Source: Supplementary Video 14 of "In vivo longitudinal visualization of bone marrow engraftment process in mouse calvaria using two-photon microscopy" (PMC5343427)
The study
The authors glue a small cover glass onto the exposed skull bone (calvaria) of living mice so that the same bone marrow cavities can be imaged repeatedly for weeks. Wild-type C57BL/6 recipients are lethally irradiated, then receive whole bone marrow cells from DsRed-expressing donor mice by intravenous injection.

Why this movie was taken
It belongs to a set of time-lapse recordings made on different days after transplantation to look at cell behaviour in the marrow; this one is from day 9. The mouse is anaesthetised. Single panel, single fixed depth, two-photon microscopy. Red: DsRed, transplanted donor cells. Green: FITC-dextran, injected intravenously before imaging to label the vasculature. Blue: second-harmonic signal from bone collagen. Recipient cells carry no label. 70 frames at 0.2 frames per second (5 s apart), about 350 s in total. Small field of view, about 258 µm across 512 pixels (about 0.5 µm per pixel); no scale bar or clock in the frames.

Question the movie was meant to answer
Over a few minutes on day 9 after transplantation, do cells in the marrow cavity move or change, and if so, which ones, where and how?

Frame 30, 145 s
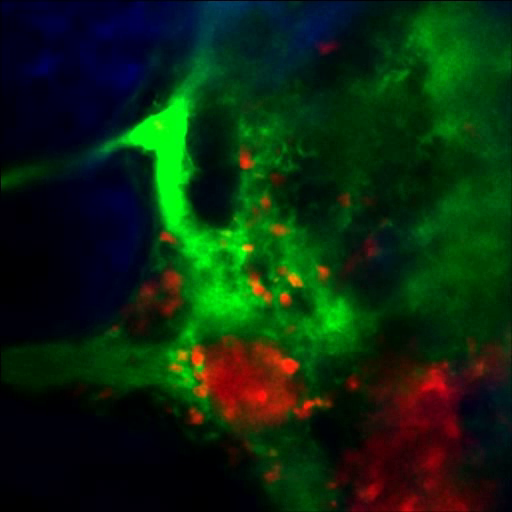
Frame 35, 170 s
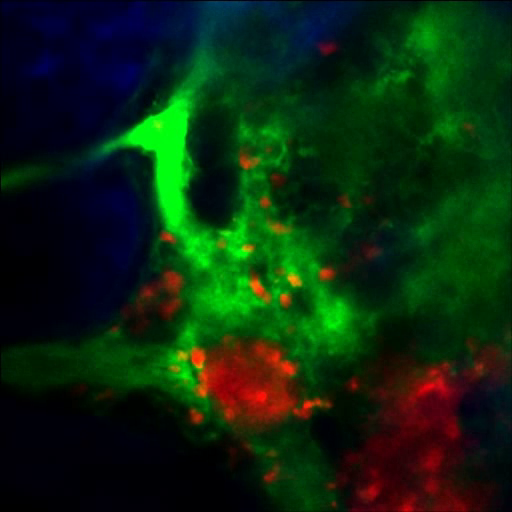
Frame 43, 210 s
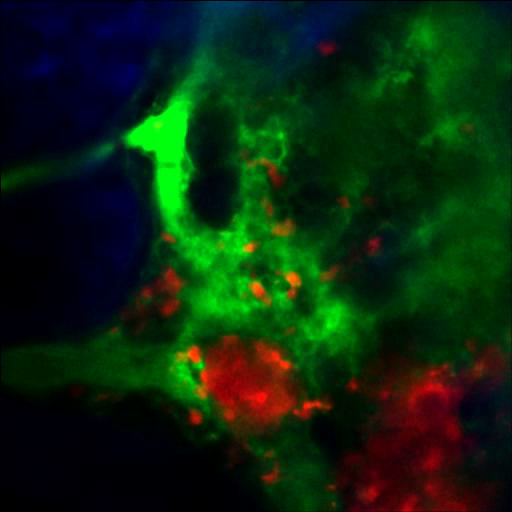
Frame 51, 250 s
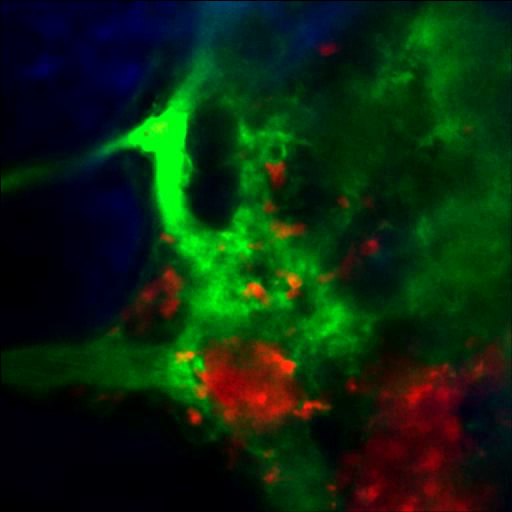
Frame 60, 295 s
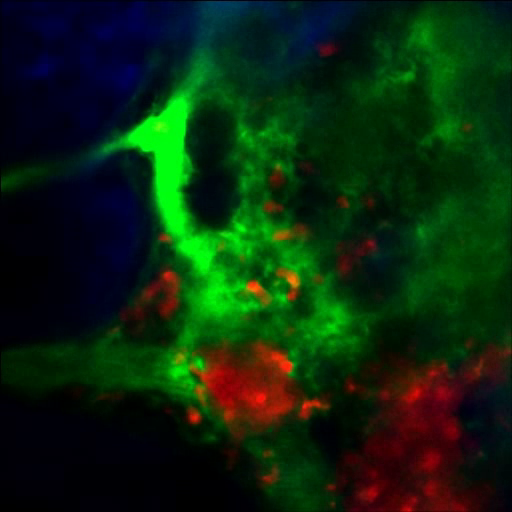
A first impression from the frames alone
A donor cell probably plugs a feeder branch for over a minute, creeps forward and is released, with dextran in the bed falling and recovering. Seen: from 175 s dextran is missing at the branch neck and weak DsRed lies in the gap. The gap creeps toward the larger vessel over about 70 s, DsRed in it brightens by 245 s, and the neck is open at 250 s. My earlier notes recorded dextran at the outlet and in the bed dropping at the start and recovering by about 10% on release. Inference: one transplanted cell deforms through a constriction and temporarily regulates perfusion of a regenerating bed. Established: stiff or large leukocytes can stall in narrow vessels. The background describes nothing about donor cells obstructing marrow inflow on day 9. Constriction of the neck with a cell trapped behind it is an alternative.

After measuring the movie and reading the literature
One cell briefly plugs a marrow feeder vessel
In one mouse nine days after a marrow transplant, one faintly red cell blocked the neck of a thin vessel for about 75 seconds, and in all three events when this neck was blocked (one long, two brief) the dye in the same patch of marrow dimmed and largely came back by the next frame.

Not testable here: blood velocity, wall position, and depth of the neck. So arrest of flow and constriction remain open, and everything below rests on one neck in one mouse.

The first reader saw a thin side branch lose its dye where it joins a larger vessel beside bone, and suspected a transplanted cell was stuck. The pixels bear this out. For 15 frames, 175 to 245 s, a gap about 5 µm wide sits in the neck; it moves about 10 µm toward the larger vessel and is gone in the next frame. Bone does not shift, so focus or drift is unlikely. Weak DsRed travels with the gap and brightens before release. It exceeds over 99% of comparable dark pixels beside bright green but is far dimmer than most donor cells, so I call it a probable donor cell.

The neck is blocked twice more, for one frame each, at 35 and 335 s; only the last is by a vivid red cell. In 3 of 3 events the same territory dims. Defined only from the long block, that territory shows its two largest single-frame falls of 48 in the two brief blocks, 15 and 22 grey levels against a spread of 2.3. Defined from the brief blocks, it recovers the onset and release of the long one. Brightness-matched tissue does not fall. In one event the raster shows lower rows dim while upper rows are not, so, assuming a top-to-bottom scan, the effect follows in about a second.

The interpretation needs trimming. Dye brightness is not flow. The fall is about 14%, immediate and flat, and mostly gone by the next frame. That suggests one bright plasma stream replaced by dimmer blood from other inlets, but this is inference. Against a full stop, the bed's fine pattern did not freeze. The far branch dimmed at onset and never recovered, other regions such as the right-hand sinus also fluctuated in the same frames, and after release the bed was brighter than before. 'Regulates perfusion' is not shown.

No plug was seen in either of two movies of this cavity on days 4 and 13, where the neck is out of plane or blurred, so frequency is unknown.

The passages read do not mention it and Figure 4b crops the neck; the static Figures 3 and 5 were not opened. The nearest paper opened describes brief capillary stalls in brain. New here is the marrow setting and the downstream territory. A fast line scan with a wall label would settle flow and constriction.

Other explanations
1. Neck leaves the focal plane, or drift (about 3%). For: green tissue drifts about 2 px. Against: one-frame onset and release, no bone shift, gap moves along the vessel with its red.
2. Global laser, detector or dextran fluctuation (about 1%). For: other regions, such as the right-hand sinus, fluctuate. Against: matched control does not fall; frames 8 and 68 are the two lowest of 48.
3. Constriction with a cell trapped in it (about 9%, untested without a wall label). For: neck green stays at 0.86-0.93 of baseline after release. Against: the gap itself translates 9-10 µm with the red; two brief passages need no constriction.
4. Weakly or unlabelled host cell or red-cell clump (about 25%, identity only). For: red is 6-17 for most of the block. Against: above 99% of other dark edge pixels; 38-62 at 245 s.
5. Bed dimming coincidental (below 2%). Against: two-way hold-out, 3 of 3 events.

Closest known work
Nearest: PMC12340613 (opened at passages): brief capillary stalls in mouse cortex with rapid oxygen drops; average effect on neighbouring capillaries small. Same: short spontaneous stalls with local consequences. Differs: brain, oxygen read-out, no plugging cell followed in the passages read. Left as new: the place (calvarial marrow, day 9 of engraftment) and a downstream dye territory that follows blockage of one neck in 3 of 3 events.
PMC10495839 (opened at passages): most cortical stalls last under 8 s. Same: a mix of brief and longer stalls. Differs: brain.
PMC7156750 (opened at passages): calvarial marrow flow reduced by norepinephrine constriction of arteries. Same tissue, other mechanism; no cell plugs in the passages returned.
PMC5669471 (opened at passages): DsRed donor marrow in calvaria; no plugging or flow result in the passages returned.
PMC11710454 (search abstract only): neutrophils obstruct cortical capillaries in an Alzheimer's model.
PMC6803816, PMC7933415 (search abstracts only): infused stem cells in heart or lung microvessels.

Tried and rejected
Bed flow by pattern freezing: frame-to-frame correlation 0.925 before, 0.900 during, 0.918 after, so no freeze; this counts against full arrest in the bed. Far upstream branch: dimmed at onset, did not recover. Red spot in the junction rose after release but was already fluctuating between about 500 and 7,000, so joining of the released cell is not claimed. Post-release overshoot in the bright vessel (201 against 189) may be drift or saturation (38% of pixels saturated). Day 13 neck: largest single-frame fall 18%, SD 9% with overall dimming, no plug claimed. Seven searches on marrow stalls, trapped progenitors, transcortical vessels and infused cells returned no marrow example; titles and abstracts only.

